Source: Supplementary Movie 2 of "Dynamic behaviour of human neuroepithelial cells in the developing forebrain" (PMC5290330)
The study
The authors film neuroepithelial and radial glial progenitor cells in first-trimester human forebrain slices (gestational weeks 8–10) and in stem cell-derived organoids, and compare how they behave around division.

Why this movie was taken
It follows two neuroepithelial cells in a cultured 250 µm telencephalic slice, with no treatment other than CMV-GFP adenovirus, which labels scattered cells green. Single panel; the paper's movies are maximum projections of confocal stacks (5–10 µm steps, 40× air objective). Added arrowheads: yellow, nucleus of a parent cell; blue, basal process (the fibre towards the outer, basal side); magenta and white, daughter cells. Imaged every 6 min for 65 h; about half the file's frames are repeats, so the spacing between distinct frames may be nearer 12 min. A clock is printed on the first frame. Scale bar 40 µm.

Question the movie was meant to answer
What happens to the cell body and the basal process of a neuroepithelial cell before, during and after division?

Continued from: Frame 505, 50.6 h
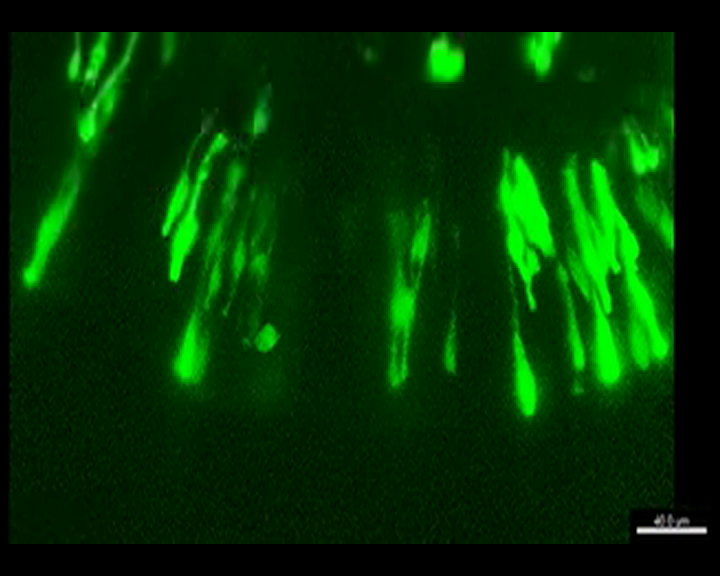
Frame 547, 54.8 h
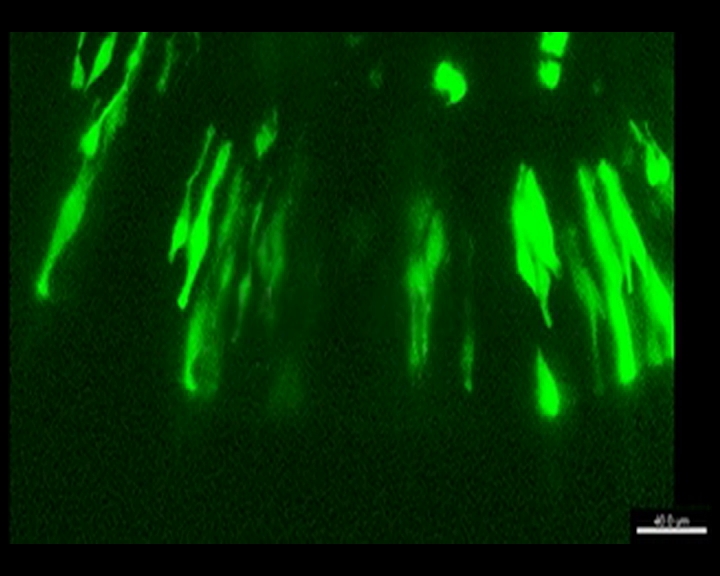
A progenitor around the bend completes apical nuclear migration and apparently enters mitosis, confirming the earlier G2 reading. Its thinned basal process is still continuous at 53.4 h, is a short stub at 53.6 h and has gone by 53.8 h, leaving a rounded soma about 18 µm across at the foot. A basal point reappears by 54.6 h, and by 54.8 h the cell is a teardrop about 35 µm long, repeating the loss and fast recovery seen before; two daughters aren't resolved.

The adjacent plump teardrop does the opposite: it slims into a column without rounding, so my late G2 reading now looks wrong. The slender cell between them keeps moving its soma basally above a thin apical process. The leftmost soma also gains about 10 µm from its tip, continuing its basal return.

The first lineage's apical bulge thins to a narrow process beside a dimmer profile, perhaps the first sign of basal return, although a depth change could contribute. The ragged body nearby shrinks to a speck and disappears between 53.0 and 53.6 h: migration out of depth and degeneration both fit.

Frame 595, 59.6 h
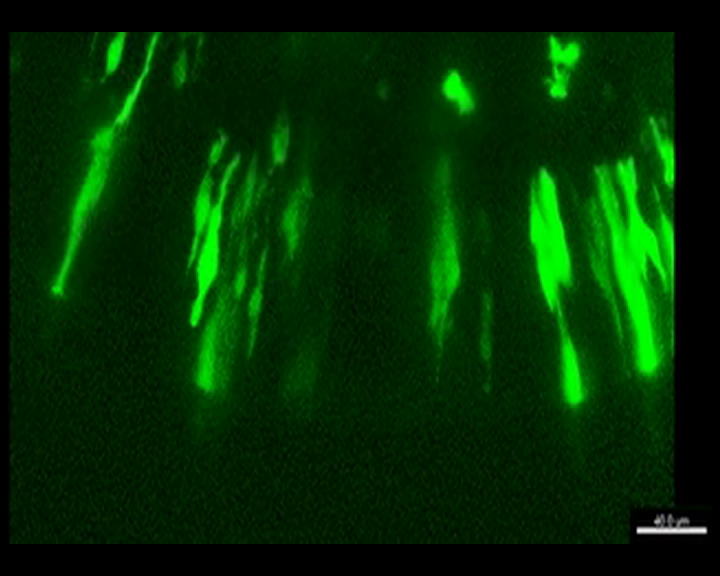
The progenitor that rounded near 54 h restores its basal process within an hour, repeating the fast recovery after division. By 55.6 h the thin basal strand reaches at least 60 µm from its foot and passes behind the bright cell mass above, while the soma stays apical. Two daughters still aren't resolved.

In that mass, a body about 12 µm wide bulges from the apical side at 58.0 h and blends back by 59.6 h. A nucleus briefly dipping apically, or one squeezing past a neighbour, would fit; it is small for the mitotic cells seen here, and no division follows visibly.

Elsewhere, basal nuclear movement slows or continues cell by cell. The leftmost soma gains only a few micrometres, staying about 50 µm above its fixed foot as its apical process thins, so its basal excursion seems nearly complete. The faint, slender cell beside the presumed sisters shifts its soma about 10 µm basally. The sisters' paired apical processes become hard to separate, through overlap or depth change. The first lineage's apical end thickens again, weakening my suggestion that basal return had begun there.

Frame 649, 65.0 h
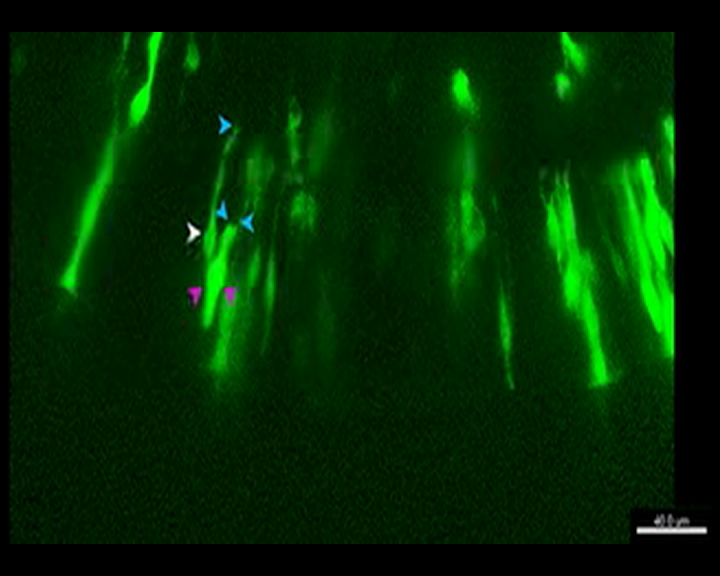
A daughter of the second parent divides, so this lineage also keeps proliferating, about 46 h after the pair first appeared. The first parent's daughters took roughly 26–29 h, so cycle lengths may differ, although an unseen intervening division can't be excluded. The daughter's spindle, about 95 µm long, loses its basal process within half an hour and becomes an ovoid of roughly 16 × 26 µm at its apical end. By 63.5 h on the clock the authors already mark two daughters, and a marked basal tip rises minutes later. By 65 h two short basal processes are marked and the pair spans about 60 µm, still less than before division. The sister, marked beside it, stays an undivided spindle with a thin basal fibre of about 60 µm, so the two have diverged in timing.

The authors also mark four descendants of the first parent, one with its soma roughly 40 µm basal to another's, suggesting basal return in at least one.

Around the bend, the cell that divided near 54 h slims above a flared apical foot as its neck thickens, probably the start of basal nuclear return.

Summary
Human forebrain neuroepithelial cells span from the ventricular surface toward the basal side, and their somata move along that axis with the cell cycle. The first parent's soma closed about 20 µm on its apical tip over 3.4 h; its basal process vanished between 4.4 and 4.8 h, two daughters sat side by side by 5.0 h, and the pair regained its length by 6.8 h. The second parent rounded by 17.3 h, was two-lobed by 17.5 h, showed two basal processes by 18.3 h and recovered by 19.2 h. The first pair's daughters divided again at about 32 and 34 h; one of the second pair divided at about 63 h. Unmarked neighbours rounded or lost the process similarly around 24.5, 33, 39, 41, 43, 44.6 and 54 h, though daughters often stayed unresolved. Opposite nuclear movements in adjacent cells argued against tissue drift, and one early soma wandered back and forth by 10–20 µm without dividing. Basal return ranged from about an hour or two to undetectable over a day. Repeated division and paired basal strands fit symmetric, proliferative divisions. Abrupt changes at 20.1 and 42.5 h are probably focus changes or recording gaps.

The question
The movie answers this fairly clearly. Before division, the soma moves to the apical end while the basal process persists (0–4.4 h). On entering mitosis, the cell rounds and the basal process disappears within about half an hour (4.8, 17.3, 39.1, 53.8 h; 63 h on the clock). Two lobes follow within about 0.2 h in the marked parents, and both daughters then extend basal processes within an hour or so, regaining the former length in about two hours (5.4–6.8, 17.9–19.2 h); the last pair was still short at 65 h. Probably the process is retracted and each daughter grows a new one: above the rounded second parent, its signal fell to background. A fibre thinned below detection, then split and refilled, isn't excluded. In zebrafish retina, actin leaves the basal process during mitosis and returns after cytokinesis (PMC2791877). Projection and overlap hide daughters in crowded places, and sparse GFP shows no fate markers.

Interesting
First, regrowth is fast and then stalls near the earlier length (about 70 to 70, 70 to 65 and 85 to 90 µm). Processes may regrow to a set length or stop at a tissue boundary. Moderately sure. Membrane-targeted GFP at higher resolution, with basal-lamina labelling, would show whether a thin fibre persists and where growth ends.

Second, basal nuclear return varies widely: a soma before the bend lay about 35 µm basally within roughly two hours of rounding, yet first-pair daughters divided again without a clear excursion. Local crowding or cell state may set the depth. Moderately sure, given overlap. A nuclear marker with a FUCCI cycle reporter, plus altered crowding, could test this.

Third, first-pair sisters divided within about 2.5 h of each other after roughly 26–29 h, whereas only one second-pair sister had divided by about 46 h. This might mark lineage-specific timing or diverging fates. Low confidence, as a division could be missed. Lineage tracking with FUCCI and fate staining would help.

